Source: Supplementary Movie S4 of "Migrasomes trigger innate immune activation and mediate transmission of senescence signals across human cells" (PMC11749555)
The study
The authors work with cultured human mesenchymal stem cells (hMSCs, derived from H9 embryonic stem cells) and fibroblasts, young or senescent, and study migrasomes: vesicles, roughly 0.5 to 3 µm across, that form on the retraction fibres of migrating cells and can be released into the medium.

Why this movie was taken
Migrasomes were purified from senescent hMSCs carrying TSPAN4-GFP (a membrane protein used as a migrasome marker) and added to unlabelled recipient cells, which the text describes as young, early-passage wild-type hMSCs. Movie S3 is the companion recording of untreated cells. Single panel: the grey image, apparently transmitted light, shows the cells; green is GFP from the added migrasome preparation. In the related figure, 0 min is the time of adding migrasomes. The printed clock runs from 0 to 60 min; scale bar 100 µm. The frame interval for this movie is not clearly stated.

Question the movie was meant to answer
Where is the GFP signal relative to the recipient cells over time, and does that change after the migrasomes are added?

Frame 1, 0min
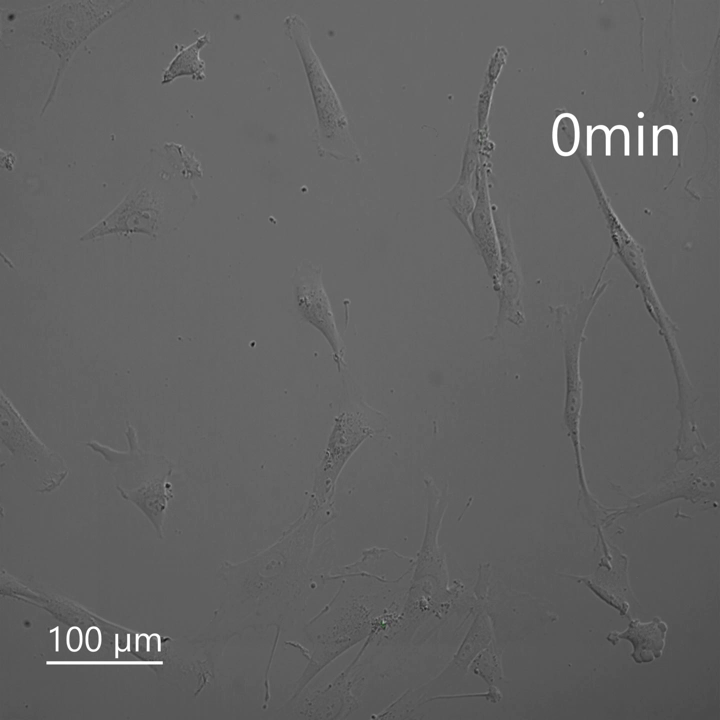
These are human mesenchymal stem cells, crawling stromal cells that adhere through integrins, push out lamellipodia at the front and pull in a trailing tail. In migrating cells generally, the tail leaves retraction fibres on which TSPAN4-rich membrane swells into migrasomes. Here that material comes from elsewhere: migrasomes from senescent donor cells carry TSPAN4-GFP, while the recipients are unlabelled, so GFP should report donor membrane. The experiment asks whether the vesicles settle on bare substrate, stick to recipient surfaces or collect with the cells, as they would if endocytosed.

At the time of addition the recipients are sparse, attached and mostly spread. Many are spindle-shaped, with long tapered processes, and some overlap or touch neighbours, while a few are compact and ragged-edged, perhaps retracting or poorly attached. Granules crowd around several cell bodies, probably lysosomes, other vesicles or surface debris; transmitted light cannot separate these.

Donor signal is almost absent. The clearest GFP is a few faint specks in a granular patch on the crowded cells near the lower edge, either early-bound migrasomes or autofluorescence. The other cells and the open substrate show little or none, giving a low baseline. Any later overlap with a cell will show association, but this flat projection cannot by itself prove internalization.

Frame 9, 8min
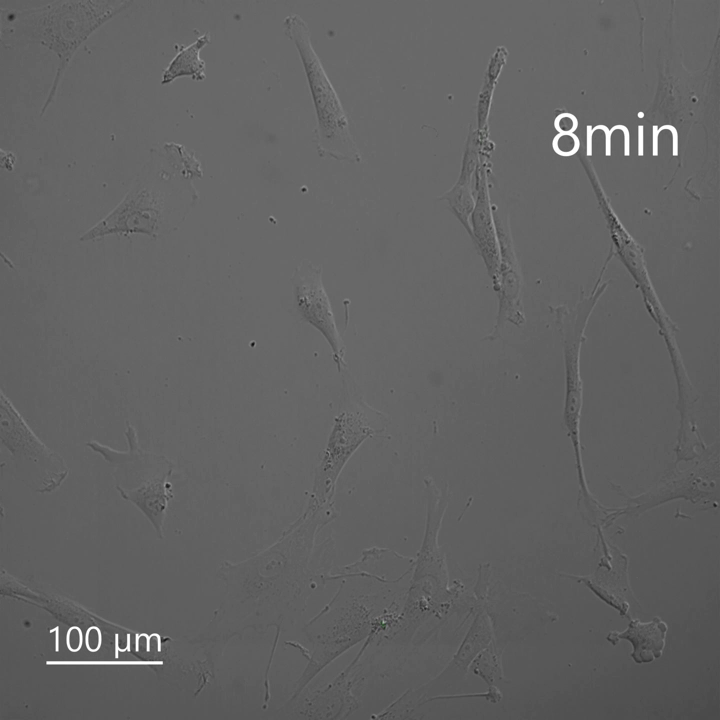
The recipient cells and the donor membrane show no visible change from 0 to 8 min. TSPAN4-GFP is still limited mainly to the faint specks in the granular patch on the crowded lower cells, and the other cells and bare substrate remain close to baseline.

The cells also keep every process, contact and margin, and even the granules around their nuclei hold their exact places. Living mesenchymal cells would be expected to ruffle their edges and move vesicles within eight minutes, so this is most likely the 0 min exposure held under a running clock, not a quiet culture.

The interval therefore says nothing about how fast migrasomes settle, whether they bind or whether the cells react to them. The fixed position of the lower specks likewise cannot separate bound migrasomes from autofluorescent granules. The next real exposure should show whether any cell has gained donor membrane.

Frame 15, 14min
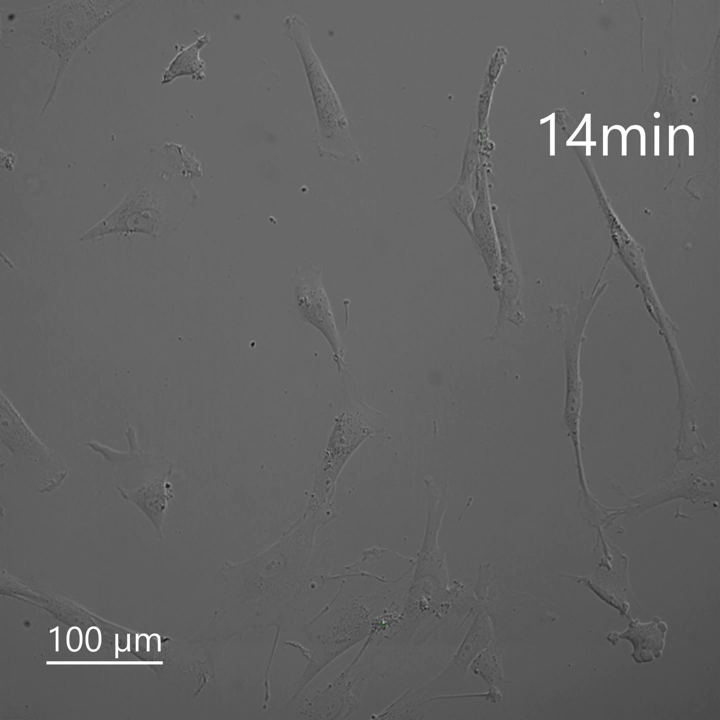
The recipient cells and the donor membrane again show no visible change from 8 to 14 min. TSPAN4-GFP remains limited to the faint specks in the granular patch of the lower cell cluster, with no new foci on other cells or on bare substrate.

The cells keep the same edges, processes and contacts down to the granules around their nuclei, so this is most likely still the 0 min exposure. The lack of gain therefore does not count against binding or uptake, and the steady brightness of the lower specks does not favour autofluorescence over early-bound migrasomes. Whether the recipients have begun to collect donor membrane, or to change shape after the addition, is unknown for this whole quarter of an hour.

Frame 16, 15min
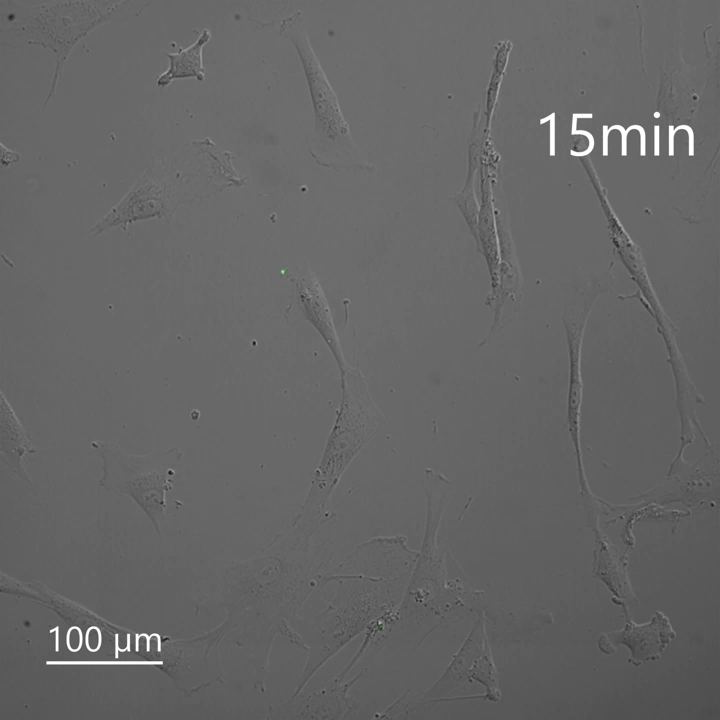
The recipient cells are clearly crawling and remodelling, and the first distinct donor signal has appeared. One compact TSPAN4-GFP focus, about the size of a migrasome or small cluster, lies at the outer end of a thin, beaded strand that runs out from the upper margin of the central spindle cell. It is probably caught on a fine protrusion or retraction fibre of that cell, though a vesicle resting on the substrate beside the strand would look the same, so it shows arrival, not uptake. A second, much dimmer speck lies on bare substrate ahead of the upper-left cell. The faint specks in the lower cluster remain with their granular patch, no brighter than before.

The upper spindle cell has broadened the thin lamella at its lower end, the upper-left cell's ruffled front has advanced by about 35 µm, the central cell's tail now reaches its neighbour, and the compact cell has changed outline, while nearby debris stays put. Such shifts across many cells are too large for mesenchymal crawling in one minute and probably represent the whole 15 min since the last real exposure.

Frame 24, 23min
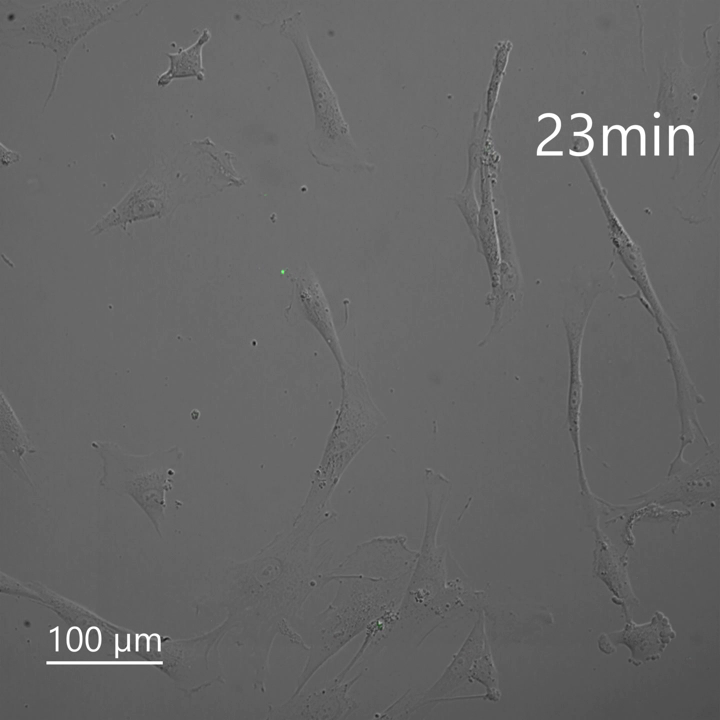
The recipient cells and the donor membrane show no visible change between 15 and 23 min. The single TSPAN4-GFP focus stays just beyond the thin margin of the central spindle cell, the faint specks stay in the granular patch of the lower cluster, and no other cell gains signal.

Every process, lamella and perinuclear granule also keeps its exact place, although these same cells had clearly remodelled by the 15 min image. Living mesenchymal cells would be expected to ruffle and move granules over eight minutes, so this is probably another held exposure, with real images perhaps about 15 min apart. The unmoving focus therefore cannot be read as a firmly anchored migrasome, nor its lack of inward movement as a failure of uptake. The next new exposure should show whether the cell's edge reaches or captures the focus, or whether it stays on the substrate.

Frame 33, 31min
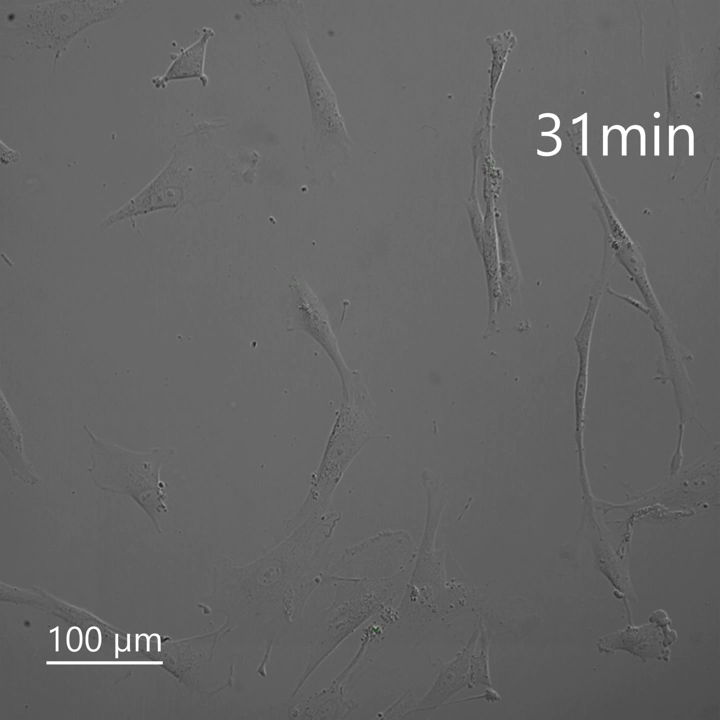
The donor membrane is not accumulating on open substrate; what remains visible sits with the cells. At the 30 min update the bright TSPAN4-GFP focus at the end of the central spindle cell's strand is gone, and two much dimmer specks lie among the granules at that cell's upper edge, about 15 µm closer to the body. The cell's granular body has shifted the same way, so the focus may have been drawn in with the retracting edge and dimmed, perhaps by partial loss, splitting or a change of focus. Its detachment, with other vesicles binding at the tip, fits as well. In the lower cluster the specks persist without gain and shift with their granular patch, as expected if attached to or inside a cell, but autofluorescence still fits. The granules of the upper cell bundle carry a trace that was already there at 0 min, so autofluorescence is likely there; human mesenchymal cells do autofluoresce in the GFP band (PMC6376004).

The recipients keep remodelling. The upper spindle cell's lower lamella has become thinner and reaches farther out, the upper-left cell keeps a broad lamella with thick ruffles at its front, and a thin spindle cell again reaches its right-hand neighbour. Such changes are typical of motile mesenchymal cells, probably actin-driven. The abrupt update supports roughly 15 min between real exposures.

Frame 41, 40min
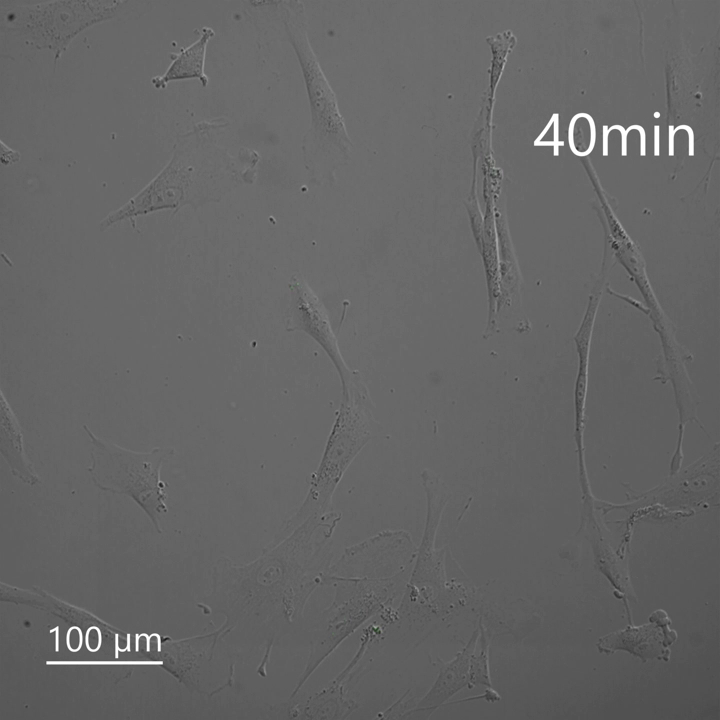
The recipient cells and the donor membrane show no visible change from 31 to 40 min. TSPAN4-GFP is still confined mainly to the specks in the granular patch of the lower cluster and the two dim specks at the upper edge of the central spindle cell. No bright focus returns beside that cell, and the bare substrate gains no signal.

Every lamella, thin process and perinuclear granule also keeps its place, in cells that had reshaped by the 30 min image, so this is most likely the same exposure held under a running clock. The interval therefore adds no evidence about binding, uptake or cell motility, and the persistence of the specks here does not count as stable attachment. As of the 30 min exposure, detectable association with recipients is sparse and limited to very few cells. If migrasomes are being captured, the next real exposure, probably near 45 min, should show more or brighter cell-associated specks, whereas autofluorescent granules should stay roughly constant.

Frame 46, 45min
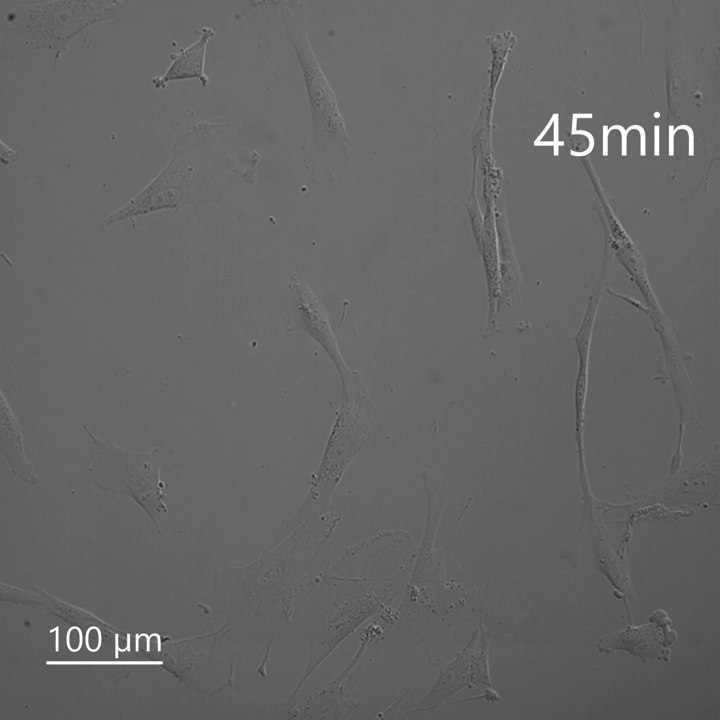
The recipient cells and the donor membrane show no visible change between 40 and 45 min. TSPAN4-GFP is still confined mainly to the specks in the granular patch of the lower cluster and the dim specks at the upper edge of the central spindle cell, with no new foci on other cells or on the bare substrate. Lamellae, thin processes and perinuclear granules all keep the places they have held since the 30 min update.

Mesenchymal cells that reshaped visibly between earlier updates would not be expected to freeze down to their granules, so this is probably still the 30 min exposure. The new exposure I expected near 45 min has not appeared by this point, so the spacing may be slightly longer or less regular than 15 min. The test I proposed, a rise in cell-associated specks if migrasomes are being captured against a steady level if the granules are autofluorescent, therefore remains open, and this lack of gain does not count against uptake.

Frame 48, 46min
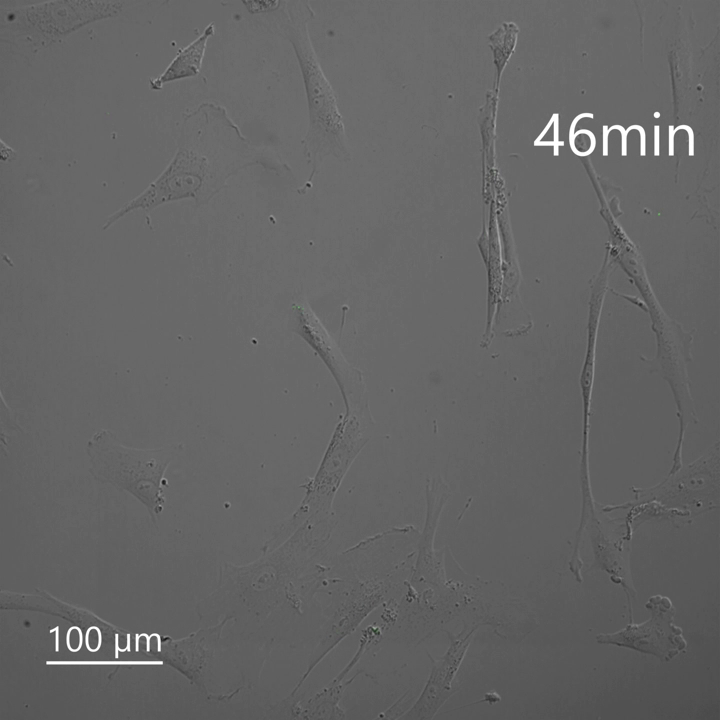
The central spindle cell carries its donor membrane with it as its upper end retracts, the best evidence so far for association with a recipient. The TSPAN4-GFP specks at that tip move about 20 µm with the withdrawing edge, continuing the inward shift of the signal since 15 min, as expected if they are bound to or inside the cell. Their signal has also roughly doubled since the 30 min exposure, from more captured vesicles or from specks gathered and brought into focus as the tip contracts. The lower cluster's specks do not brighten, so the gain is not general; that steadiness favours autofluorescent granules there. Endocytosis at the tip is unproven.

A separate bright focus appears on open substrate beside the right-hand spindle cell, so not all donor material is cell-associated.

This new exposure, about 15 min after the last, shows continued migration: the upper-left cell and the bundled cells spread thin, ruffled lamellae, and the top spindle cell extends a process to a particle, which shifts by about 6 µm while most other debris stays put, probably pulled.

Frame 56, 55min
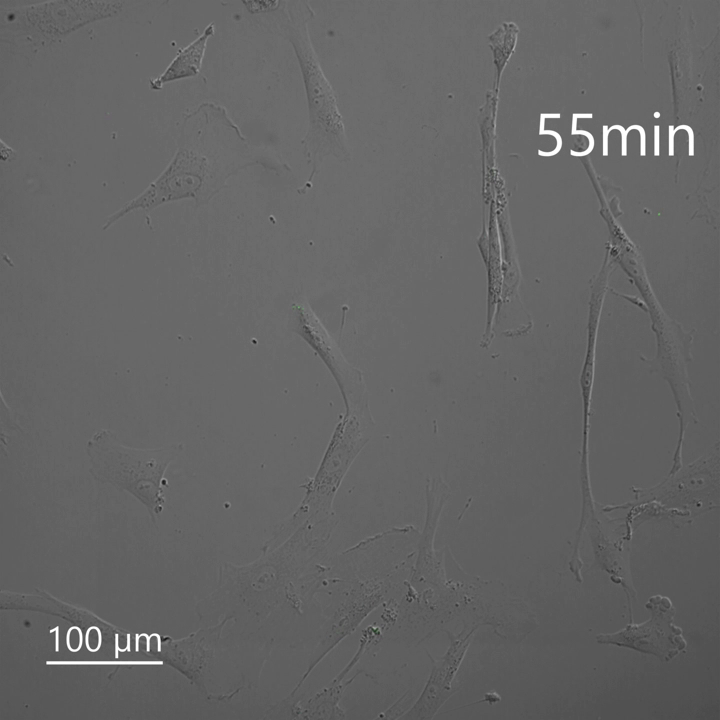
The recipient cells and the donor membrane show no visible change from 46 to 55 min. TSPAN4-GFP specks remain at the upper tip of the central spindle cell and in the granular patch of the lower cluster, and the separate focus stays on open substrate beside the right-hand spindle cell. The thin, ruffled lamellae of the bundled and upper-left cells, normally among the fastest-changing parts of a crawling cell, also keep their exact outlines, so this is most likely the 46 min exposure still held.

The interval therefore cannot show whether the tip specks are moving inward, as endocytosed vesicles often do when carried toward the nucleus, or whether the substrate focus is firmly attached. The evidence still stands at a small amount of cell-associated signal in a few recipients plus one focus off the cells. A new exposure, if one comes near 60 min, could test whether the specks again travel with the central cell.

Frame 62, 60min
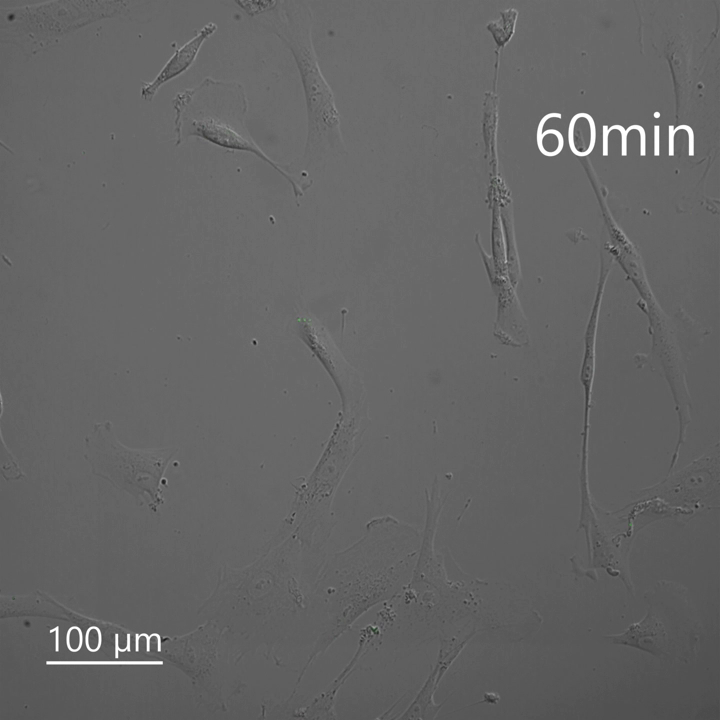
The central spindle cell again carries its donor membrane with it as the tip retracts. The TSPAN4-GFP specks at its upper end stay along the margin while that end withdraws about 12 µm, and their signal rises by about a third, which strengthens the case for attachment. They have not visibly moved toward the nucleus, so surface-bound migrasomes or peripheral endosomes both fit. The focus beside the right-hand spindle cell has gone, so it was probably loosely held or left the focal plane. A new, equally bright focus lies on a beaded strip at the edge of a lower-right cell, where it meets its neighbour. The lower cluster's specks show no gain, and a faint trace over the upper-left cell's granules may only be autofluorescence concentrated as its body thickens.

The recipients remain motile. The upper-left cell has released its long tail and its narrowed body has jumped about 50 µm into the area its lamella had covered, probably by elastic recoil, with a process reaching the particle. The compact, ragged cell at lower right has spread a broad, thin lamella and lost contact with its neighbour, so it is not dying. In the bundle, one cell's upper neck has thinned to a fine strand while a broad lamella spreads below. Internalization remains unproven.

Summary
Mesenchymal stem cells crawl by extending thin lamellae and withdrawing their tails, and migrasomes normally form on the fibres left behind. Here TSPAN4-GFP should mark migrasomes from senescent donors on unlabelled recipients. Real images come about every 15 min (near 0, 15, 30, 46 and 60 min), so the intervening frames add no evidence.

At 0 min signal was almost absent, apart from faint specks in a granular patch of the lower cluster. At 15 min a bright focus lay at the end of a thin strand from the central spindle cell. At 30 min it was replaced by dimmer specks at that cell's upper edge, which then brightened and followed the retracting end through 60 min. A focus on open substrate near the right-hand spindle cell was seen only at 46 min, and one on a beaded strip at a lower-right cell's edge only at 60 min. Throughout, recipients spread lamellae, retracted tails and changed contacts; even the compact, ragged cell had spread by 60 min, so there was no general rounding or detachment.

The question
GFP starts near baseline and becomes sparsely associated with a few recipients, chiefly the upper tip of the central spindle cell. There the signal moves inward with the cell by about 15, 20 and 12 µm over successive intervals. It falls sharply after 15 min and then roughly triples between 30 and 60 min, which suggests capture or attachment. The lower-cluster specks were present at 0 min and never gained, so autofluorescence or very early binding fits them. The untreated recording shows one much fainter speck on a cell in its first two exposures and none from 30 to 60 min, so later gains like those here are not seen there, although display settings may differ. The movie answers partly: most recipients show no clear signal, and the flat projection cannot separate surface binding from internalization.

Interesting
First, the central cell's specks stay at its retracting end rather than moving toward the nucleus. Donor vesicles may bind trailing membrane or retraction fibres and be reeled in, or sit in peripheral endosomes. Confidence is moderate for attachment, low for mechanism. Confocal stacks with a membrane dye, and an acid wash or surface quench, would separate these.

Second, the upper end of one bundled cell becomes a compact mass joined by a fine strand at 60 min, having advanced roughly 30 µm since 0 min. The cell may be shedding a motile fragment, or merely stretching between two adhesions. The shape change is clear, fragmentation is a guess. Longer imaging with nuclear and actin labels would show whether the strand breaks.

Third, a particle is displaced by about 6 µm once the top spindle cell's process reaches it at 46 min, and farther by 60 min, when the upper-left cell, having dropped its tail, also reaches it. The cells probably pull on it; confidence is moderate for traction, low for attraction toward it. Placing inert or matrix-coated beads near cells, and scoring displacement and turning, would test both.

